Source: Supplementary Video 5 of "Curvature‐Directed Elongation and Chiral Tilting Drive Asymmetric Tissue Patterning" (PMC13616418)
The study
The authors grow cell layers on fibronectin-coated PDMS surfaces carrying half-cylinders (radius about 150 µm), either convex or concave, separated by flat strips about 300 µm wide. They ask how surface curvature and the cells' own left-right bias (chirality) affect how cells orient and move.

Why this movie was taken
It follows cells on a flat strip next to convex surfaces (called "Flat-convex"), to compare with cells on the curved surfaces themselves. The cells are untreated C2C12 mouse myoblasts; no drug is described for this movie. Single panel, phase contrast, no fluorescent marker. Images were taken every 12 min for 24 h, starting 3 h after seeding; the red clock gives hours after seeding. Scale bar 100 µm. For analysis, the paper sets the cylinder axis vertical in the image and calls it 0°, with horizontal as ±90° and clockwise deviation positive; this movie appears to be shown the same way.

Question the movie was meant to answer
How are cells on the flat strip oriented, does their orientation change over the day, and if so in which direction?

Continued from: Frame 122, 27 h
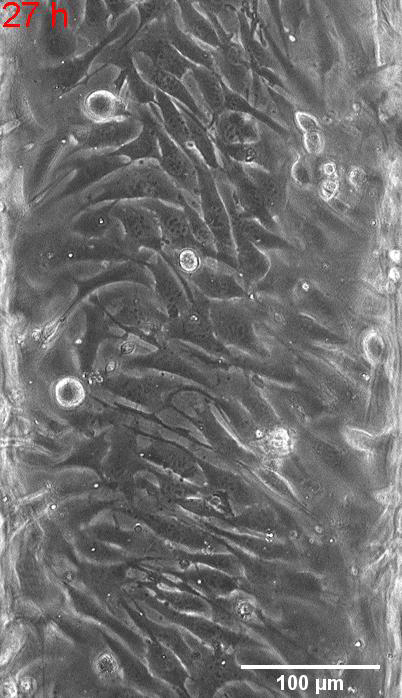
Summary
C2C12 myoblasts grip fibronectin, pull on it with actomyosin and, when crowded and elongated, tend to align by contact, like a nematic liquid crystal. At 3 h the layer is nearly continuous but mixed, with polygonal cells and spindles pointing many ways and only a weak transverse lean. From 6 to 11 h more cells become spindles and small aligned groups form, while a burst of mitosis (around 9-10 h) repeatedly removes and returns cells. By 13 h a near-transverse, slightly anticlockwise domain fills the lower strip, beside a clockwise mid-strip bundle. From 13 to 20 h transverse cells on the right become oblique first, the bundle loosens, and anticlockwise cells spread through the middle and upper strip. Denser division from about 21 h, with some probable apoptosis, opens gaps, but many daughters rejoin the local axis. By 27 h most interior cells tilt anticlockwise, steeply in the upper strip, while clockwise upper-left rows form a chevron. The borders never draw the whole layer parallel to themselves.

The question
Orientation does change, and the mean turns clockwise. With the cylinder axis at 0°, the strip's mean axis is weakly near transverse at 3 h (about +82°), near transverse at 13 h (about -83°), -73° at 16 h, -63° at 18 h and about -56° from 20 h to the end. The 13 to 20 h shift is about 24° clockwise (bootstrap range 15-35°), and local order rises from 0.2 to about 0.6 before easing to 0.5. So the final tilt is anticlockwise of the cylinder axis, but it is reached by turning clockwise from transverse. Some patches differ: the core of the lower domain first turns slightly anticlockwise, and the upper-left patch loses order before re-forming at about +67°. Whether single cells rotate or are replaced is not resolved.

One strip cannot establish chirality. The companion flat strip beside concave surfaces ends near +35°, with no comparable sustained clockwise shift, so the tilt is not the same on every flat strip. In other work C2C12 layers tilt to one side on patterned substrates, a bias weakened on soft PDMS (PMC12677580, PMC6190404), but angle conventions and boundaries differ. Replicate strips are needed.

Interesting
First, dividing cells can carry orientation forward. At 24 h an upper-strip pair separates along its parent's tail, and similar cases recur. In other cells daughters respread along retraction fibres (PMC7614879), which may happen here, with neighbours correcting misaligned divisions. I am fairly confident of the pattern, less so of the cause. Test: track parent, spindle and daughter angles, and cut retraction fibres by laser.

Second, the chevron at upper left (25 to 27 h) forms only after anticlockwise order there collapses at about 24 h, and may be a comet-like +1/2 defect. I am moderately sure; its charge was not measured. Test: map the director field, and use traction microscopy to ask whether stress or cell death concentrates there.

Third, rounding comes in bursts around 10 h and again from about 21 h, when bright rounded bodies roughly double. This suggests partial cell-cycle synchrony after seeding. Confidence is low to moderate, because the count includes dying cells and cell number also rises. The mean axis stops turning at about 20 h, just before this second burst, perhaps because rounding loosens the layer. Test: count mitoses per cell with a FUCCI reporter, then block division and measure ordering.

